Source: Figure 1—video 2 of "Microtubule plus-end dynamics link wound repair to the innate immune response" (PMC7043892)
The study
The authors use a short pulse (1–3 s) of a 405 nm laser to wound the epidermis of living young adult C. elegans, immobilised with levamisole, and film the subcellular events that follow. The tissue wounded is the lateral part of hyp7, a large syncytium lying under the cuticle; seam cells run alongside it.

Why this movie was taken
It is part of the basic description of the wound, looking at the plasma membrane. The worm carries wrt-2p::GFP::PH-PLC1δ, in which GFP (shown in grey) labels the membrane lipid PIP2; the strain also carries a GFP-tagged histone (H2B). No RNAi or other treatment is mentioned. It is a single-panel view; related figure images are from a spinning disk microscope. The Methods say wounding was done between the first and second Z stacks. An asterisk marks the wound site; the number of wounds is not stated. The clock is min:s and runs from 00:00 to 10:45; distinct images appear to be about 15 s apart. Scale bar 5 µm.

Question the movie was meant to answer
Does the PIP2 membrane signal change after a laser wound, and if so how, where and when?

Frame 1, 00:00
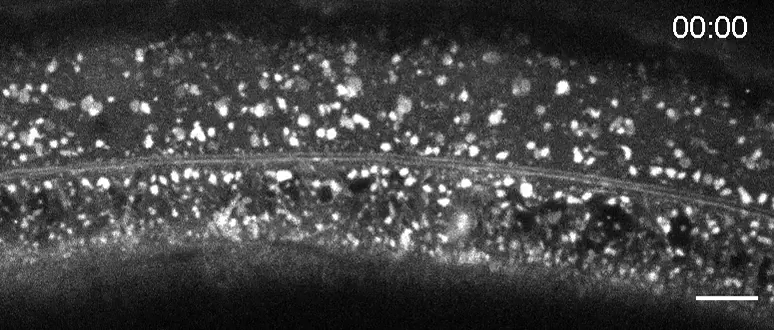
The lateral epidermis is intact in this frame: there is no asterisk, gap or local rise in signal, so this is the resting baseline. Most of this tissue is hyp7, a thin syncytium that secretes the cuticle and serves as the worm's outer barrier, with many nuclei sharing one cytoplasm. A puncture therefore threatens a very large cell, which must reseal its membrane and, as known from other work, reorganise its cytoskeleton and switch on innate defences.

GFP::PH-PLC1δ binds PIP2, a lipid of the inner plasma membrane leaflet that helps anchor cortical actin and guides membrane traffic, and is the substrate for phospholipase C. The laser will test whether PIP2-rich membrane gathers where the cell is damaged.

At rest, the probe gives a diffuse, fairly even signal with many bright bodies, up to roughly a micrometre or more across, on both sides of fine parallel lines running lengthwise. Most bodies are probably meisosomes, stacks of folded apical plasma membrane under the cuticle: in young adults this probe largely coincides with a meisosome marker, which does not coincide with the endosome or autophagolysosome markers tested (PMC10010689). The lines are probably the seam–hyp7 border or seam membrane beneath the cuticle ridges. The dark patches beside them are probably organelles that exclude the probe. The histone tag identifies no clear nucleus here.

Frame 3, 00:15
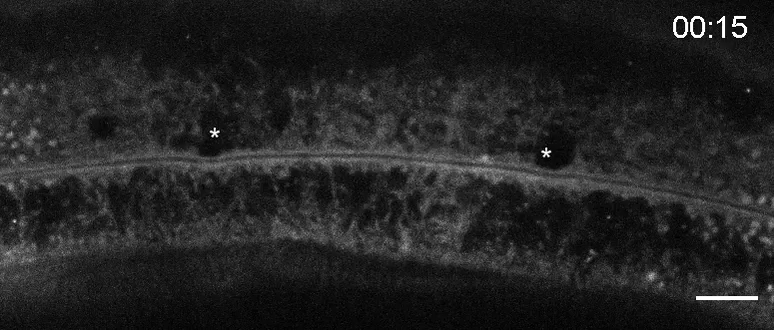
The epidermis has now been wounded at two sites, both in hyp7 right beside the lengthwise lines. At each asterisk the GFP::PH-PLC1δ signal is missing from a patch roughly 2–3 µm across, the right one larger, and the lines bow slightly away from the left one, suggesting local distortion of the tissue. The laser has probably destroyed or displaced PIP2-bearing membrane there, although bleaching of the probe could leave the same dark patch.

Neither wound has a clear PIP2-rich rim yet, so any recruitment of this lipid is either slower than these first seconds or still too weak to see. Two similar unmarked dark patches, one already faintly present before wounding, show that darkness alone does not identify a wound.

The bright bodies, probably meisosomes, have vanished from most of the field but persist toward both ends, while the strip carrying the lines stands out as a smooth band. These bodies are shallow folds of the apical membrane, so a shift in focal depth across the curved worm, perhaps as the tissue jolted, explains this better than a tissue-wide loss of PIP2. Overall brightness therefore cannot be compared with the baseline.

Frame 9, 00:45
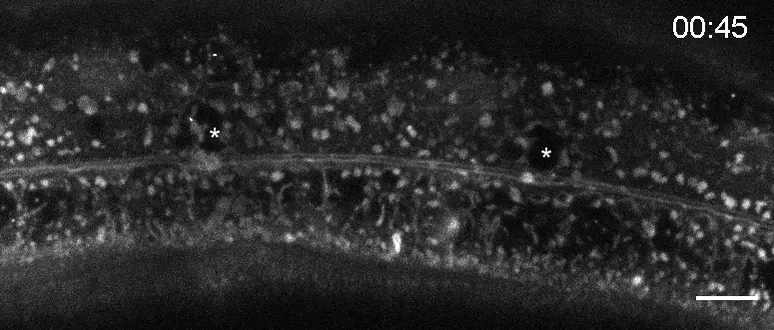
The wounds are still open to the probe 30 s on, but hyp7 is starting to bring PIP2-rich membrane to their edges. The earliest sign is at the right wound: a GFP::PH-PLC1δ focus about 1 µm wide, absent before wounding, appears at 00:30 between the gap and the lengthwise lines and strengthens clearly by 00:45, when small patches also flank that gap. Beside the left wound, a hazy patch about 2 µm wide follows at 00:45 where the gap meets the lines. Neither wound has a continuous rim. The new signal could be membrane delivered by vesicles, local PIP2 synthesis, or membrane crumpled by the injury.

Both gaps persist. Needle punctures, which bleach nothing, also deplete this probe temporarily in hyp7 (PMC10176212), so loss of PIP2-bearing membrane is a likelier cause here than bleaching alone.

The bright bodies reappear, still dim, at 00:30 in the arrangement they had before wounding, far from the wounds too, which supports the earlier focal-shift reading. Short, curved tubule-like profiles now show among the dark areas across the lines, perhaps membrane infoldings or endosomal tubules; focus could also have revealed these, so they cannot be called a wound response.

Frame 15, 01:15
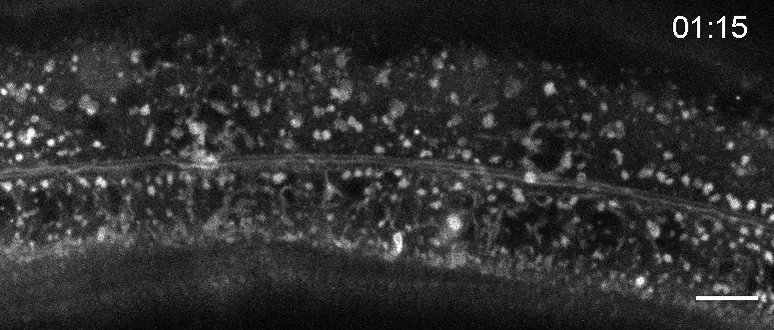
Hyp7 is now clearly concentrating PIP2-rich membrane at both wounds. At the left one, the hazy GFP::PH-PLC1δ patch beside the lengthwise lines brightens stepwise at 01:00 and 01:15 and extends into an irregular column along one flank of the gap. Fainter signal encroaches from the opposite side, so the gap is less distinct. At the right wound, the scattered patches become a broken, uneven rim by 01:15, around a centre that is still largely dark.

Bright bodies away from the wounds mostly hold their positions and change much less, so a focal shift alone is unlikely to explain this build-up. The irregular clumps fit vesicle delivery or folded membrane better than a smooth cortical ring, though local PIP2 synthesis could contribute. Any PIP2 breakdown by phospholipase C is not dominating at the margins. The enriched lipid could help recruit actin regulators and repair proteins, but this movie shows neither them nor whether the membrane has resealed.

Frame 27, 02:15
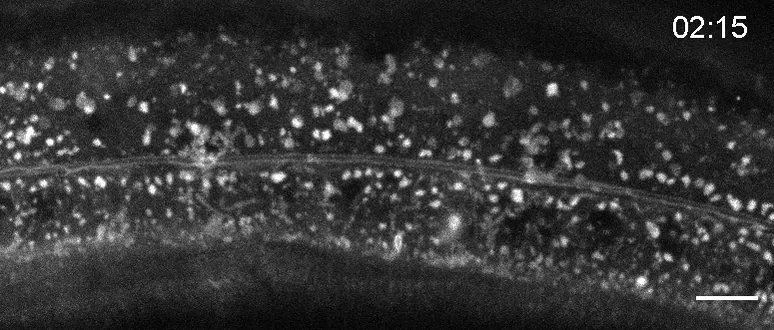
Hyp7 is now extending PIP2-rich membrane around the wounds rather than simply intensifying the first patch. At the left wound, the GFP::PH-PLC1δ column persists on one flank while curled, mesh-like strands fill in opposite it. By 02:00–02:15 they nearly encircle a dark core about 1 µm wide, much smaller than the original gap. The right wound lags: its enriched margin becomes broader and hazier, mainly on one flank, and its dark centre is reduced but still clear, about 2 µm wide. Bodies everywhere brighten as focus recovers, so the shape of the response is safer evidence than its brightness.

The large bright bodies nearby, probably meisosomes, mostly hold their positions, so hyp7 is not visibly feeding them into the wounds. Needle-wounded hyp7 behaves alike: PH::GFP rises locally without recruiting nearby puncta, and the rise depends on PI 4-kinase and the PIP2-making kinase PPK-1 (PMC10176212). Local PIP2 synthesis is therefore a strong candidate here. Added or folded membrane probably contributes too, because a companion movie with a prenylated GFP, which does not bind PIP2, shows a similar lacy rosette around a dark core.

The strands favour a convoluted membrane network over a smooth contractile ring, but the shrinking cores do not prove resealing. Tubules across the lines rearrange between frames, so they are dynamic; their link to wounding remains uncertain.

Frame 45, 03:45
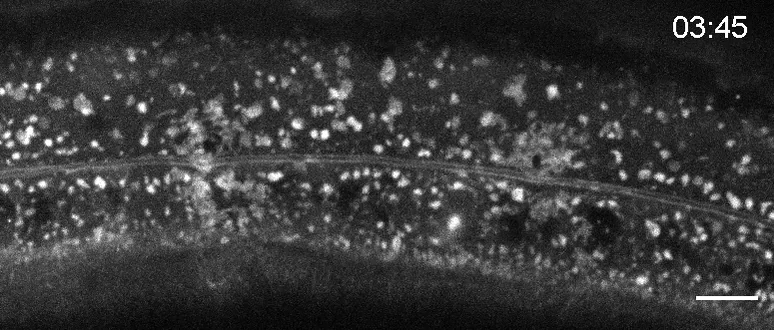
Hyp7 is now spreading its membrane response outward, while only the right wound centre closes in. There, the broken GFP::PH-PLC1δ margin thickens from about 02:45 into a mesh roughly 6 µm across, and the dark core shrinks from about 2 µm to well under 1 µm wide, so this wound has overtaken the left one. The left core does not shrink: it stays at roughly half to one micrometre, and is if anything slightly larger at 03:45, although its mesh keeps extending.

The probe also gathers across the lengthwise lines, opposite both wounds: by 02:45 at the left, growing into a broad branched patch, and by 03:00 at the right. Hyp7 lies on both sides of the seam, so a shared cytoplasm could carry the response across, probably by a spreading signal that drives local membrane infolding, vesicle accumulation or PIP2 synthesis. Laser damage there cannot be excluded, but the delay argues against it.

Most large bodies nearby stay put, so the lacy texture still favours remodelled membrane over a contractile ring. Resealing remains unproven.

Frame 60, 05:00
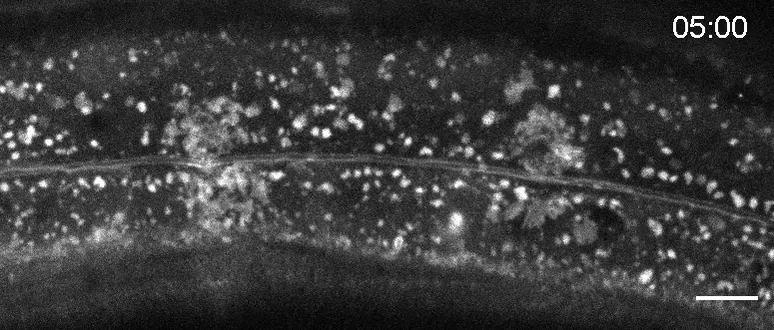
Hyp7 has now filled both wound cores with PIP2-bearing membrane, about a minute apart. The right core goes first, at 04:00–04:15; the left persists until 04:30, then shrinks and is no longer distinct at 05:00. These separate timings make a focal shift an unlikely sole cause. Filling fits a membrane patch closing over the holes, but only a permeability test would show a seal.

The membrane keeps remodelling after filling. By 04:45 the right mesh opens a dim zone about 2 µm wide, bordered by curved strands and brightest on one flank. It is less dark than the original gap, so probably thinned or reorganised membrane rather than a reopened wound.

Across the lines, the left patch thickens into a mesh about 7 µm wide. Opposite the right wound, GFP::PH-PLC1δ instead spreads as smooth-edged lobes, with a separate 2 µm patch enlarging inside a dark area. These are probably flattened membrane folds or sheets, whose growth supports a response still spreading beyond the punctures.

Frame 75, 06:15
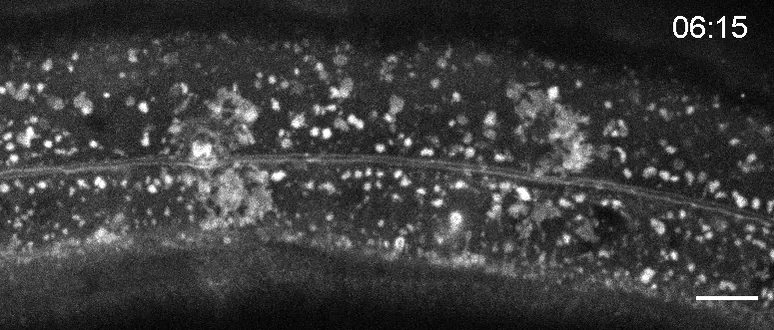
Hyp7 has moved from filling the wounds to reorganising the membrane it gathered, and the two sites now differ. At the left wound, PIP2-rich membrane condenses beside the lengthwise lines: a GFP::PH-PLC1δ focus emerges at about 05:30 and by 06:00–06:15 is a compact spot nearly 2 µm wide. Curved strands partly surround it while the nearby mesh thins. This could be a membrane plug, or folds gathered inward by a contracting cortex, but actin is not labelled.

At the right wound, the dim zone widens and opens along one flank, leaving an irregular band that reaches outward and joins a previously separate patch. Hyp7 is probably flattening, retrieving or redistributing excess membrane, or breaking down its PIP2; reopening cannot be excluded.

Across the lines, the left mesh becomes more compact. The right lobes fragment, and the patch in the dark area turns angular, then shrinks and dims, so the outward spread I described at 05:00 is now reversing there. Neighbouring bodies stay largely stable, arguing against a focal shift.

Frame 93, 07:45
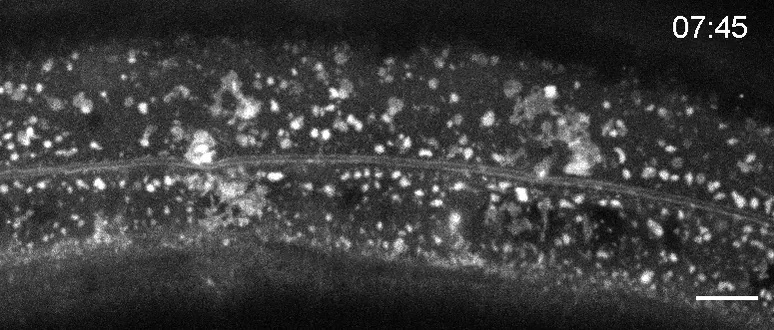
Hyp7 is now clearing much of the wound-induced membrane while keeping compact PIP2-rich remnants close to the lengthwise lines. At the left wound, the GFP::PH-PLC1δ spot enlarges by about 07:00 into a lobed clump 2–3 µm long. The strands around it fade, leaving the outer mesh as a shrinking, separate island. The right wound follows a related course: the band end nearest the lines condenses and brightens from about 06:45, and a small focus sharpens across the dim zone.

Folds could be drawn together by cortical contraction or packed into a plug, while endocytosis, flattening or PIP2 breakdown removes the rest. Without a membrane-independent marker, lipid loss and membrane loss look alike.

Across the lines, the left mesh thins and opens holes. The right lobes dwindle into narrow strands by 07:30, and the patch in the dark area nearly disappears. This reversal suggests the outward response was temporary remodelling. Most nearby bodies persist, so focus alone is an unlikely cause.

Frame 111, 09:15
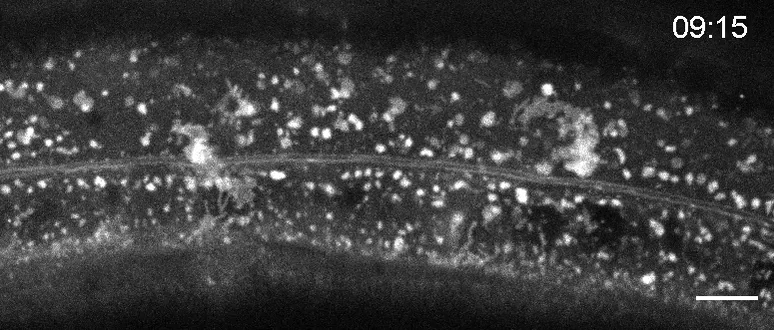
Hyp7 is still remodelling its wound membrane: clearance continues in places, while the left remnant spreads again. From about 08:15 to 08:45, the GFP::PH-PLC1δ clump there sends out a curved arm. From about 08:30, PIP2-rich signal builds across the lengthwise lines, and by 09:15 it joins the clump to the opposite mesh and blurs the lines. Membrane is probably spreading under or over this border, but if the lines mark the seam edge, the seam cell's own membrane may be responding.

The opposite mesh opens into slender strands about 2 µm long, running roughly crosswise. These look like membrane tubules, perhaps drawn out along microtubules or by local tension; neither is visible here.

At the right wound, the band thickens and smooths into an arc around the dim zone, so it is consolidating rather than clearing as I suggested at 07:45. Across the lines, its strands fade further. Nearby bodies mostly hold still, so these opposite trends suggest local redistribution.

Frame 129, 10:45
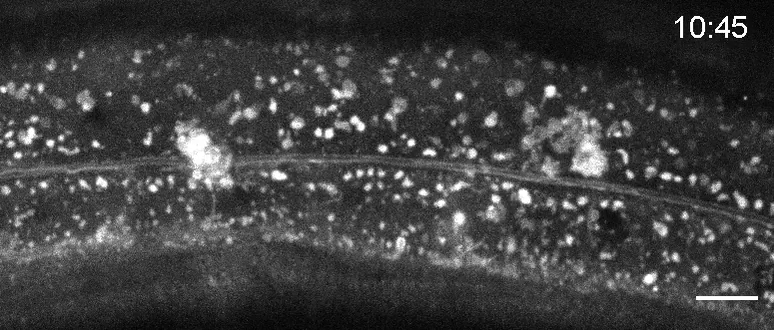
Hyp7 is now gathering PIP2-rich membrane into a compact mass at each wound while the surrounding network thins, so repair has not returned the membrane to its resting state. At the left wound, the GFP::PH-PLC1δ clump brightens and by 10:15–10:45 straddles the lengthwise lines as a dense body about 6 µm long. The opposite mesh shrinks over the same period to a thin strand, and the outer island breaks up. Membrane is probably being drawn inward, by cortical tension or along the cytoskeleton, though local clearance plus new delivery would look similar.

At the right wound, the arc does not simply consolidate, as I suggested at 09:15: its end nearest the lines condenses into a triangular patch about 3 µm wide, while strands cross the dim zone and partly refill it. This argues against a persistently open hole, but does not prove a seal. Distant bodies stay largely stable, so the enrichment remains wound-centred over ten minutes after injury.

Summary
Hyp7, the syncytial outer epidermis, responds to puncture by building and then remodelling PIP2-rich membrane, reported by GFP::PH-PLC1δ. At 00:15 both wounds, next to the lengthwise lines, are dark gaps 2–3 µm wide. A focus appears beside the right gap at 00:30, a haze beside the left at 00:45, and an irregular margin marks both by 01:15. The margins spread into meshes. The right core shrinks steadily and fills at 04:00–04:15; the left narrows early, then holds at about 0.5–1 µm until 04:30 and fills by 05:00. From 02:45–03:00 the probe also gathers across the lines opposite each wound, but this signal later recedes. After about 05:30 the meshes thin unevenly, and compact masses remain beside or across the lines at 10:45.

The lacy texture fits folded, tubulated or newly delivered membrane better than a smooth contractile ring. A companion movie with prenylated GFP, which does not bind PIP2, shows a similar rosette, so membrane itself probably gathers. In needle-wounded hyp7 the PIP2 rise also needs PI 4-kinase and PPK-1 (PMC10176212). PIP2 could help recruit actin regulators and repair proteins, but none are labelled. The movie does not prove resealing.

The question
Yes: the PIP2 signal changes. It is first lost at the punctures (00:15), accumulates beside them from 00:30–00:45 and around them by 01:15, expands and fills the cores by 04:00–05:00, then condenses into bright local masses that last to 10:45. The frames at 00:00, 01:15, 03:45, 07:45 and 10:45 show this sequence. The answer is clear for where and when the signal changes, because most distant bodies keep their arrangement while the wound regions are rebuilt. It is only partial for how: more membrane, folding and higher PIP2 per membrane look alike here. Possible bleaching and a focal shift complicate the first frames, and distant bodies keep brightening until about 02:30. This is one worm with two wounds and no unwounded control.

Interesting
1. PIP2-rich membrane appears across the lines about 2.5 min after wounding, then mostly recedes. A signal may spread through the shared hyp7 cytoplasm, or the seam may respond. I am confident of the delay, not the cause. Separate hyp7 and seam membrane markers, with calcium imaging, could test this.

2. Late signal condenses against the lines, and at the left wound straddles them (10:45). The seam border might anchor or pull membrane inward. The pattern is clear, but the wounds were made there, so anchoring is a guess. Wounding farther away and perturbing actin or microtubules would help.

3. The large bright bodies, probably meisosomes (folded apical membrane, PMC10010689), mostly stay put while wound membrane builds, so they are probably not its main source. I am moderately sure: needle-wound work also saw no recruitment of nearby puncta (PMC10176212), but small vesicles are unresolved. Imaging a meisosome marker, a PIP2-independent membrane marker and a Golgi marker with this probe, and blocking PIP2 synthesis or exocytosis, could identify the source.

